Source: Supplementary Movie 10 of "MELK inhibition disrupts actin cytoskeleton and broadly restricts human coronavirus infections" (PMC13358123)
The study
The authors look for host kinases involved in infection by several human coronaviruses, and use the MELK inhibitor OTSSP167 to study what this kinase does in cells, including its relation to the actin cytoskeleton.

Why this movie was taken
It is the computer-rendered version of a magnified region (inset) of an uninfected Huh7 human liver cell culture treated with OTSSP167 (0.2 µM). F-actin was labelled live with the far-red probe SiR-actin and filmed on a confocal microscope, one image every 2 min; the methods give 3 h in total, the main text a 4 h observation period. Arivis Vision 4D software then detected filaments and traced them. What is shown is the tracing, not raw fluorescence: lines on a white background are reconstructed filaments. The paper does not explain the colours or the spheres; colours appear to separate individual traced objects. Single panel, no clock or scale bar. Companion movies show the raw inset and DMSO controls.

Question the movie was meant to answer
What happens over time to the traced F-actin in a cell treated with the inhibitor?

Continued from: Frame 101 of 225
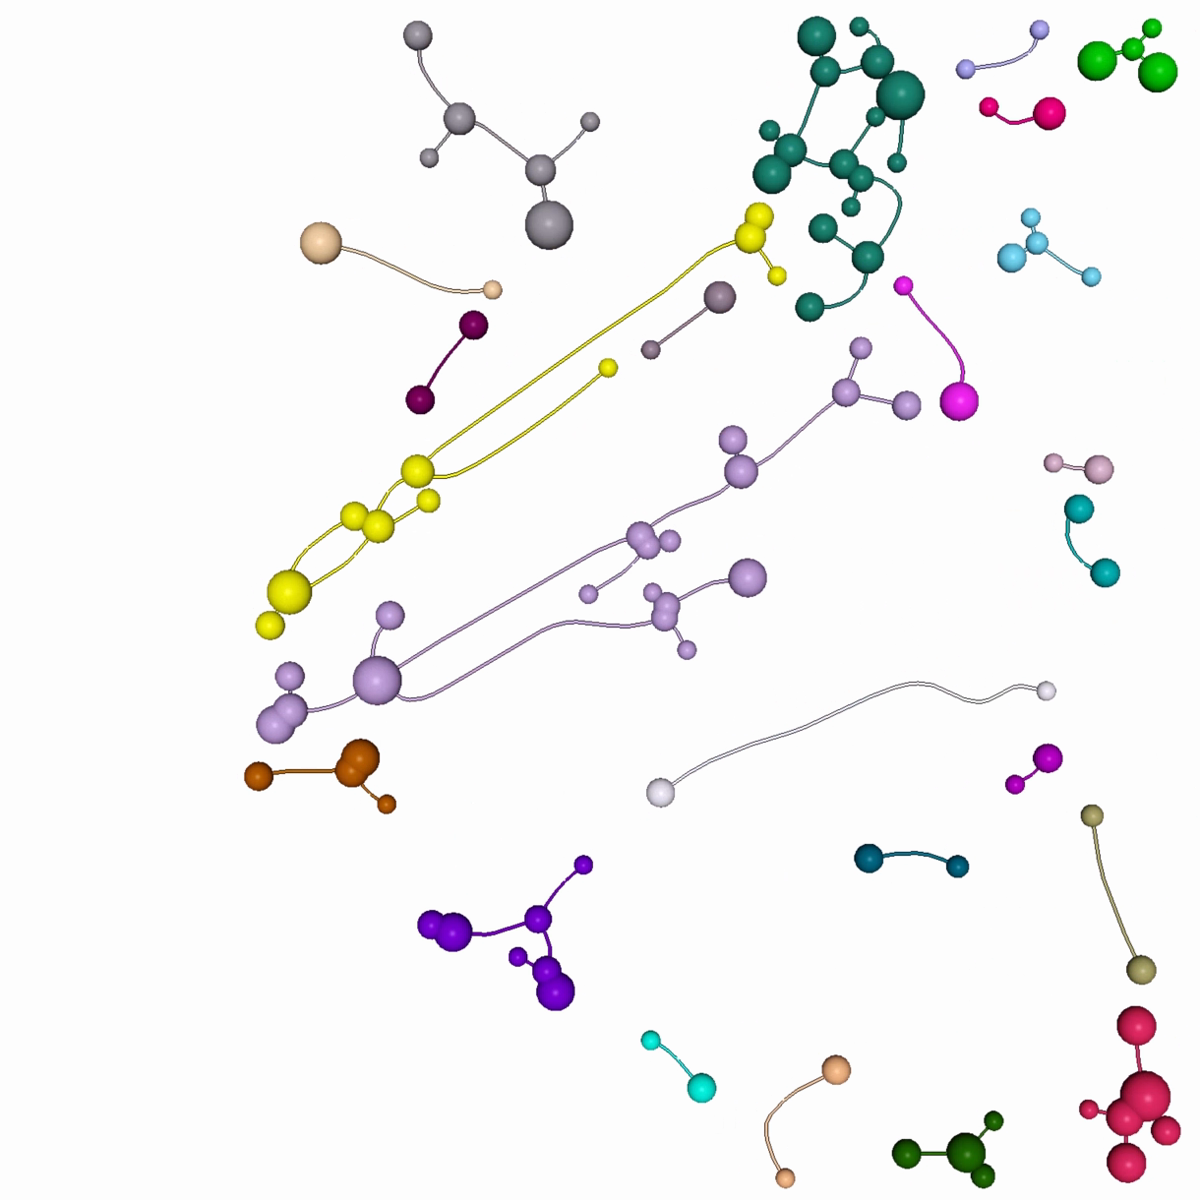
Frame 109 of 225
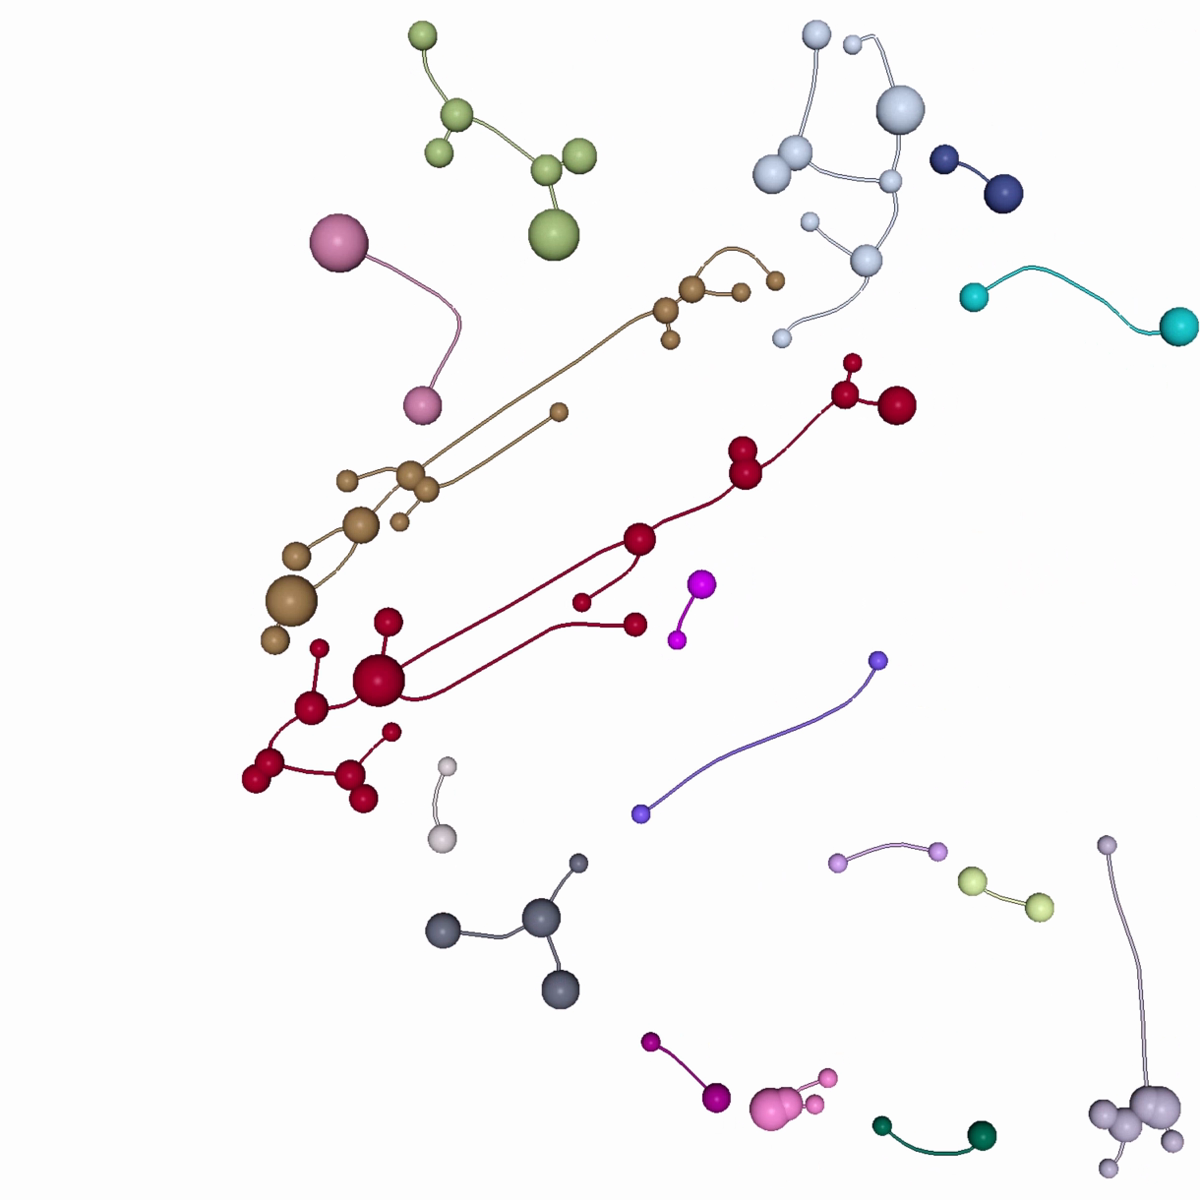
The actin system rebuilds links at its edges while its central web thins. The outer cluster rejoins the lower left pair early and stays joined, so the break in my last note was probably dimming of a thin link. Near the lower right corner, a descending segment likewise joins the cluster below it and stays joined, consistent with a dim stretch brightening or being reinforced by cross-linking.

The hub loses most of its fine branches, leaving two strands with one cross-connection. It briefly takes up a descending segment on its right, but that segment then disappears, so the right side has not recovered. Neither left pair regains the hub.

Bundles also lose inner reach: the upper pair's second member and the lower pair's lower member end farther out, although such tips have flickered before. The lowest bundle drops the inner extension I thought was strengthened, so that gain was short-lived. Selective loss of inner actin by disassembly or unbundling is possible, but a link to OTSSP167 still needs the DMSO control.

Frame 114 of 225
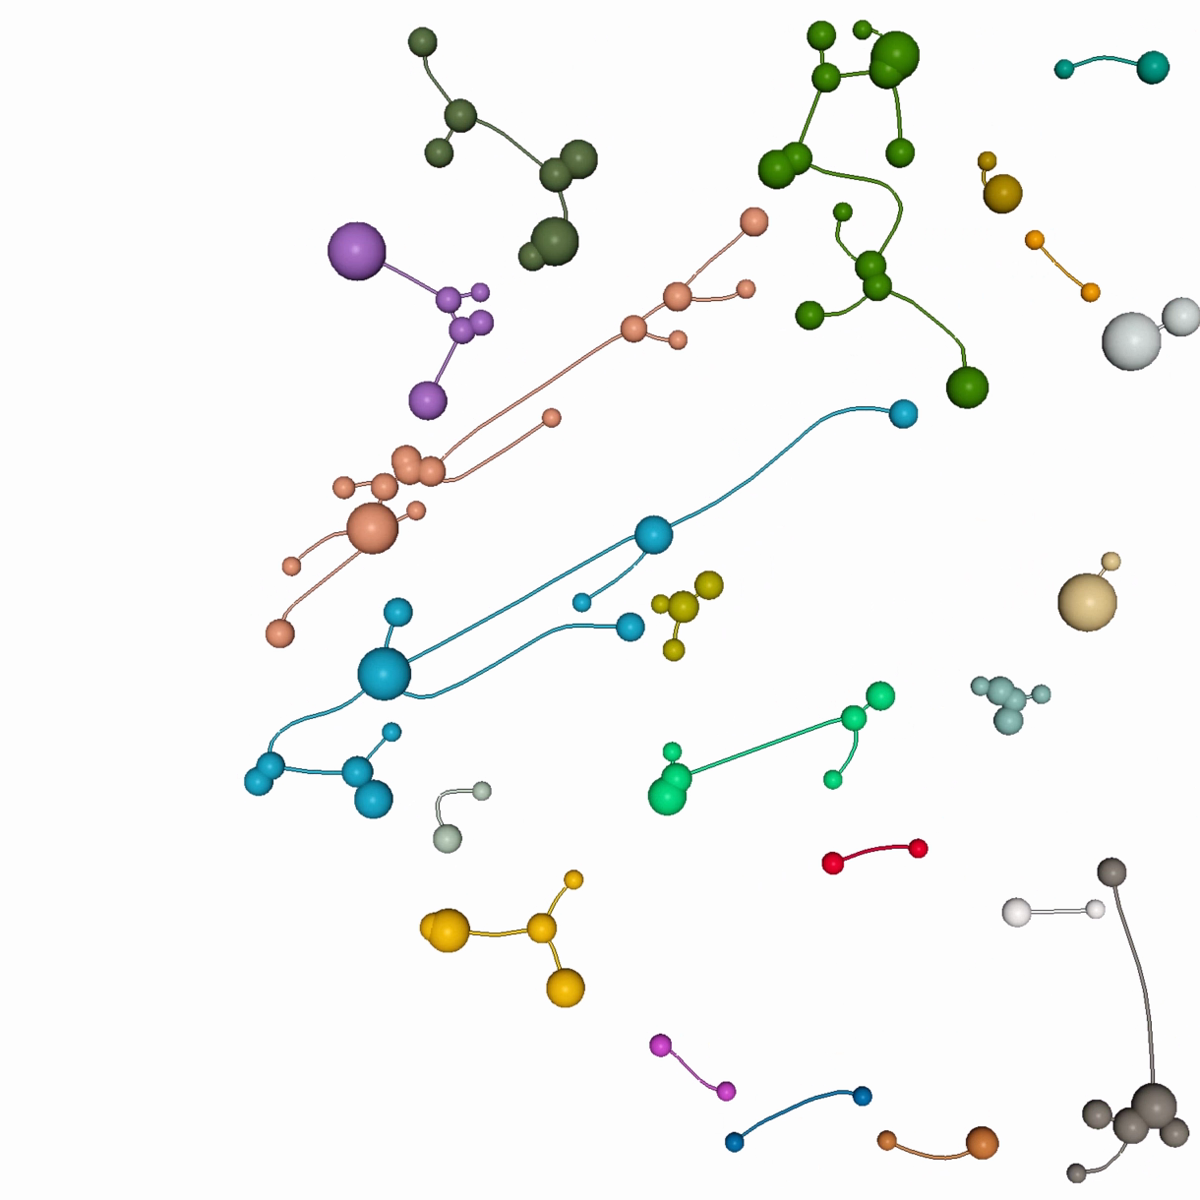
The actin hub regains reach toward the left bundles without reconnecting to them. Early on it gains a cross-link near its top, while its right strand loses the connection below. It also sends a new arm downward that stays, ending just short of the lower pair's upper member. The upper pair's leading member likewise turns its inner end toward the hub, leaving another short gap. Paired ends facing each other suggest dim linking actin, although new polymerisation could have built the arm. This softens my reading of steady thinning at the hub.

The lower pair's lower member briefly joins the isolated segment beyond its tip, then parts from it again, so its lost reach is probably partly a weak, dim stretch. The lowest bundle becomes straighter and shorter by the end, which tension or loss of its outer part could explain.

On the far right, a long curved trace gives way to short pieces. It runs through a group of round label spots in the raw companion, so it was probably spots joined by the tracing, not a bundle that disassembled. Any role for OTSSP167 still needs the control.

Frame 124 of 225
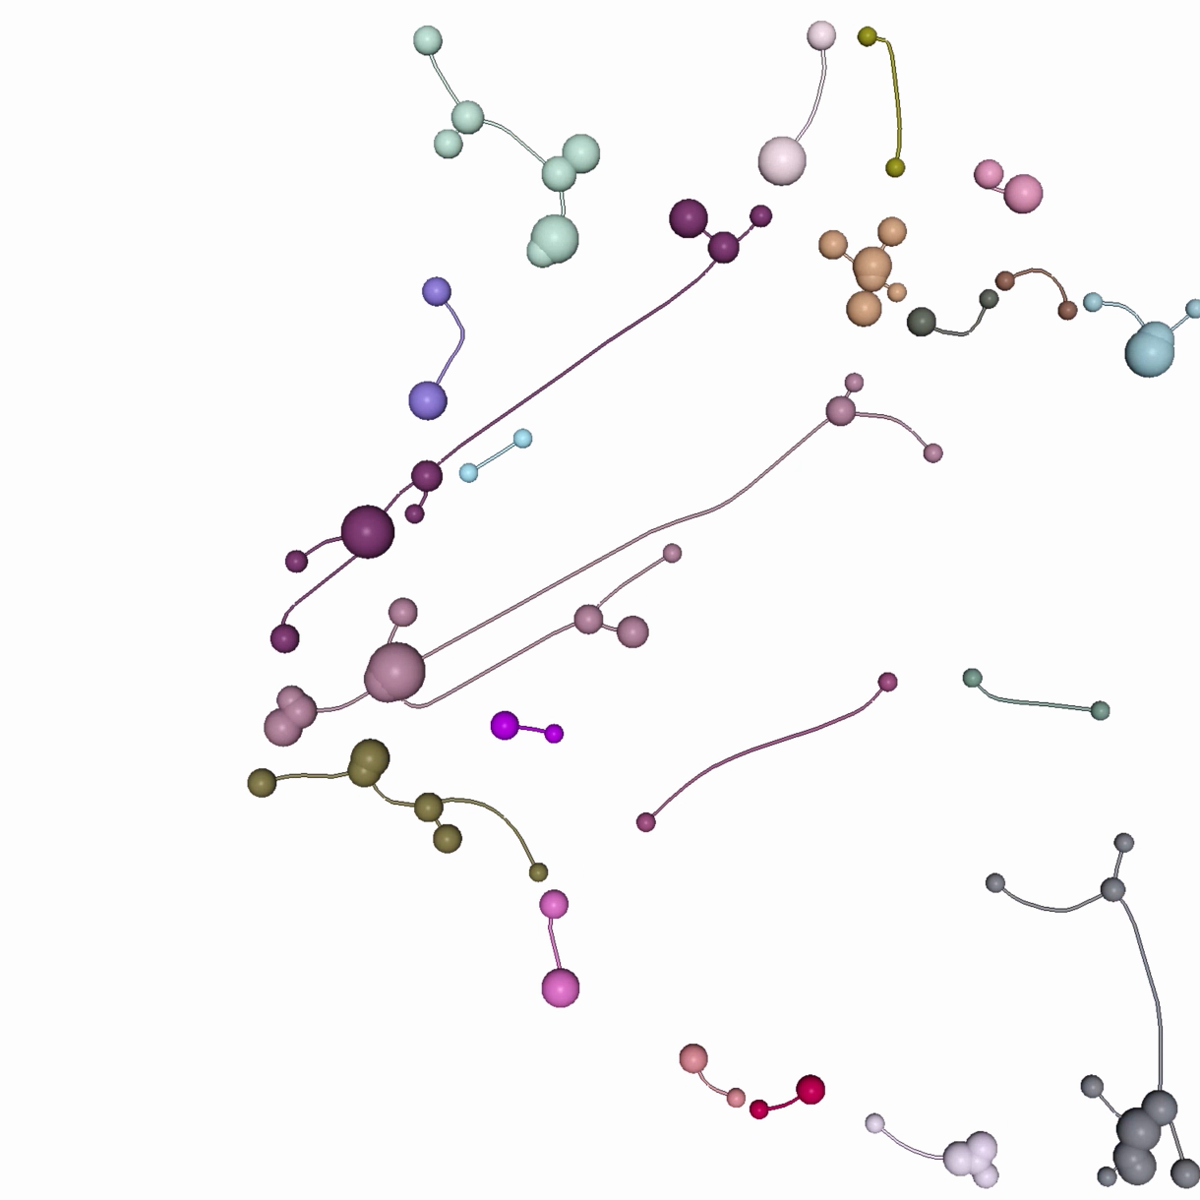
The traced hub breaks up while the long left bundles outlive it. Its link to the lower web gives way first, and then the two upper strands part, leaving a small branched cluster below them. The raw companion still shows one continuous, slowly dimming patch of actin here, so the breaks mark signal that has become too even or too faint to trace and are weak evidence for severing. The arm I took for renewed reach shortened early and is now at most a detached fragment, so that gain was short-lived.

In the upper pair, the second member briefly meets the first at both ends, then vanishes. A short piece later returns on its old line, favouring dimming over complete zippering. The leading bundle still runs toward the hub.

The lower pair loses its outer cluster again; that cluster instead connects to a curved neighbour. Yet the pair's own outer end barely moves. Its spur switches to the lower member, supporting a thin cross-bridge. The lowest bundle is curved again, weakening my suggestion of tension-driven straightening. Linking actin is again the part most often lost from the tracing, but this does not isolate an OTSSP167 effect.

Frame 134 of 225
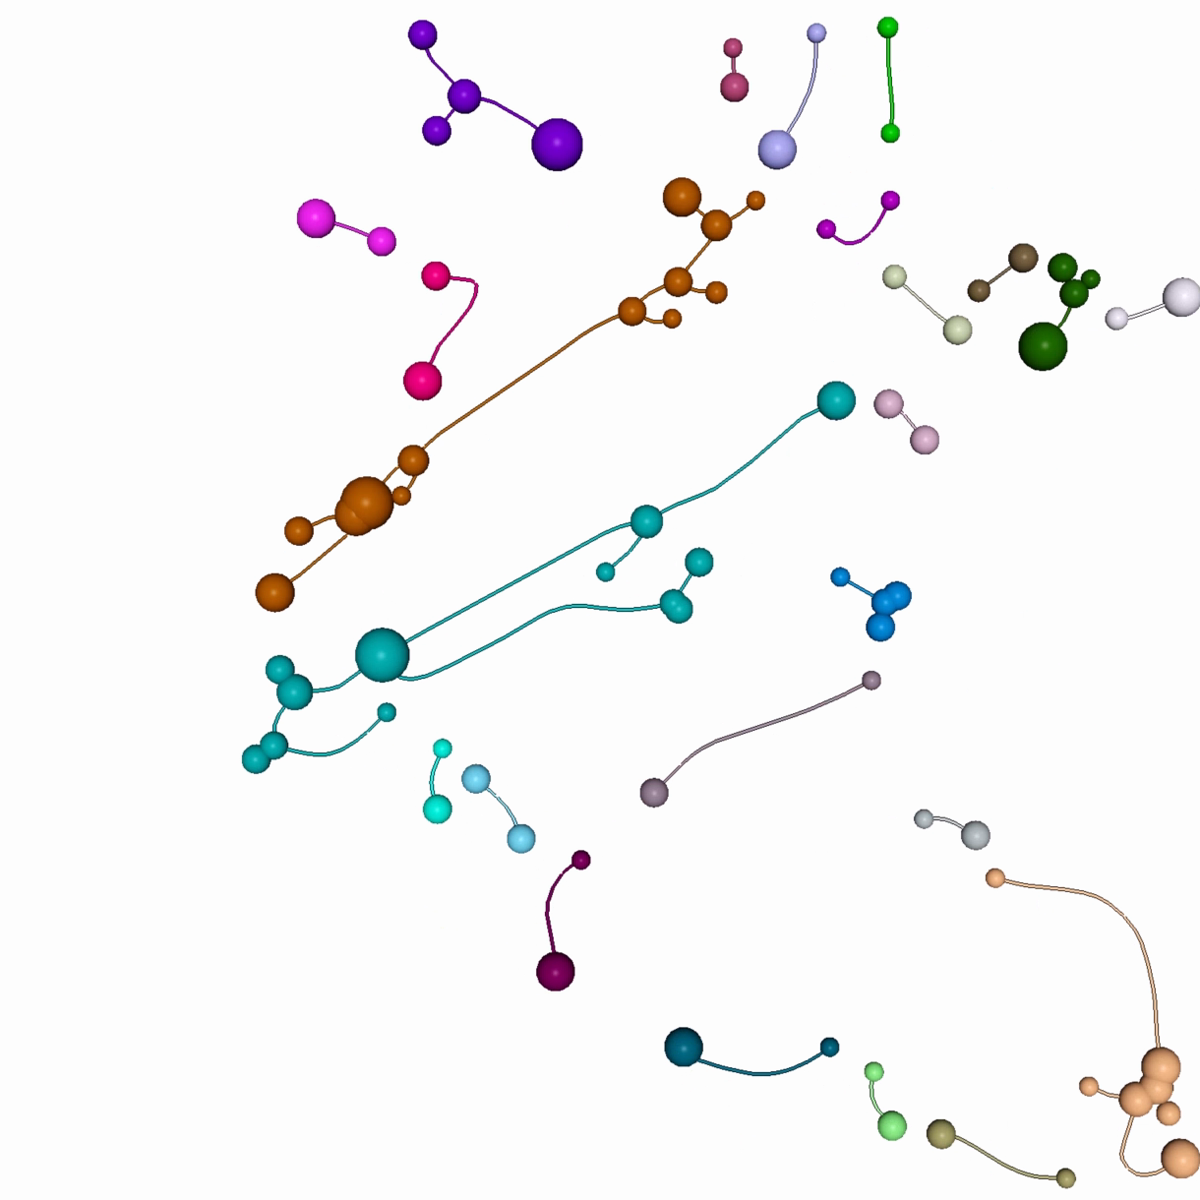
The hub drops out of the tracing as a junction while the long left bundles persist. The compact hub first opens into an elongated branched strand, then splits end to end, leaving short separate pieces in its place. In the raw companion the actin patch at this site hardly changes, so tracing near the detection limit explains the split better than a physical break.

The leading upper bundle briefly joins a strand at the top of the view, then breaks near its inner end and is whole again along nearly the same course. That favours a weak stretch over lasting severing. Its second member survives at most as a side branch.

The lower pair's spur alternates between members, further supporting a thin cross-bridge, and its lower member regains the segment beyond its tip, which it has held only intermittently. The outer cluster leaves its curved neighbour, now in short pieces, and rejoins the pair, so the separation I reported last time was temporary.

The whole network shifts in one step at the end, by nearly 2% of the field, and every region moves alike. This is a stage or field shift and not contraction. None of this isolates an OTSSP167 effect.

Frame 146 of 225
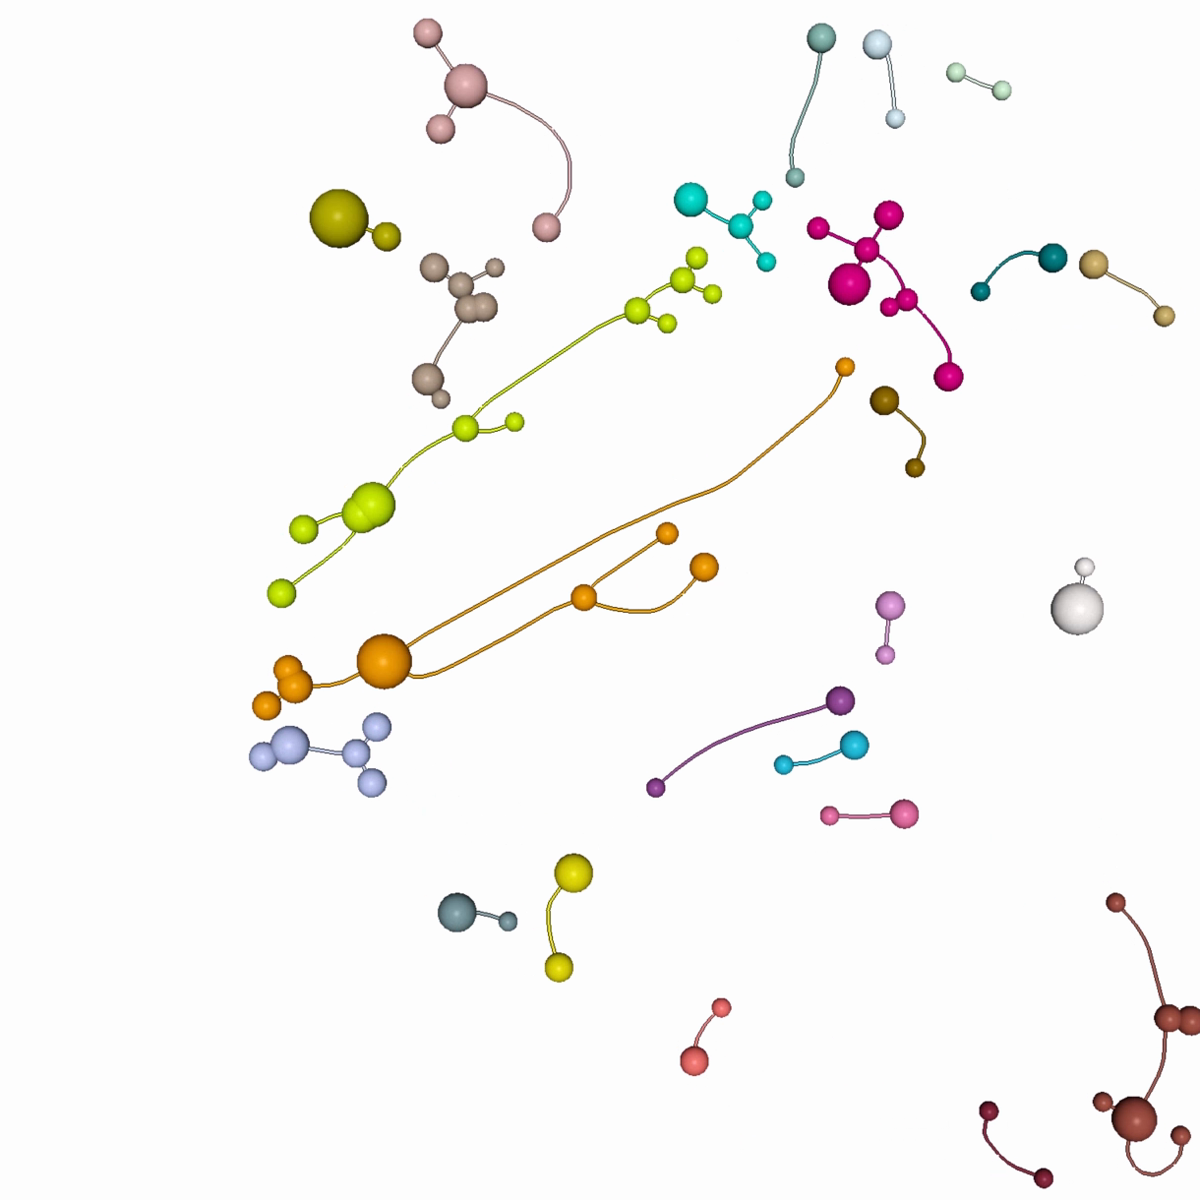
The actin system partly regains its traced hub, which corrects my last note's view that it was lost as a junction. The short pieces there soon join into a branched strand, and its form keeps changing. Its link to the descending segment on the right appears, breaks and is back at the end. Repeated return to the same place suggests that dim actin remained, as the raw companion confirms, and fine changes in its form carry little weight.

Outside the hub, the lower left pair keeps its course, while its outer cluster divides and the lower part stays separate. Its upper member briefly reaches a segment beyond its inner end, hinting at a dim continuation toward the hub. The leading upper bundle parts from its topmost branch, rejoins it, and has lost it again at the end.

At the upper left edge, a branched piece shows a curved extension in most images, though not all. In the raw companion this traces the rim of a round gap in the cell margin, left as the edge retracts, so it does not show a new stress fibre. Long bundles still outlast their junctions, without isolating an OTSSP167 effect.

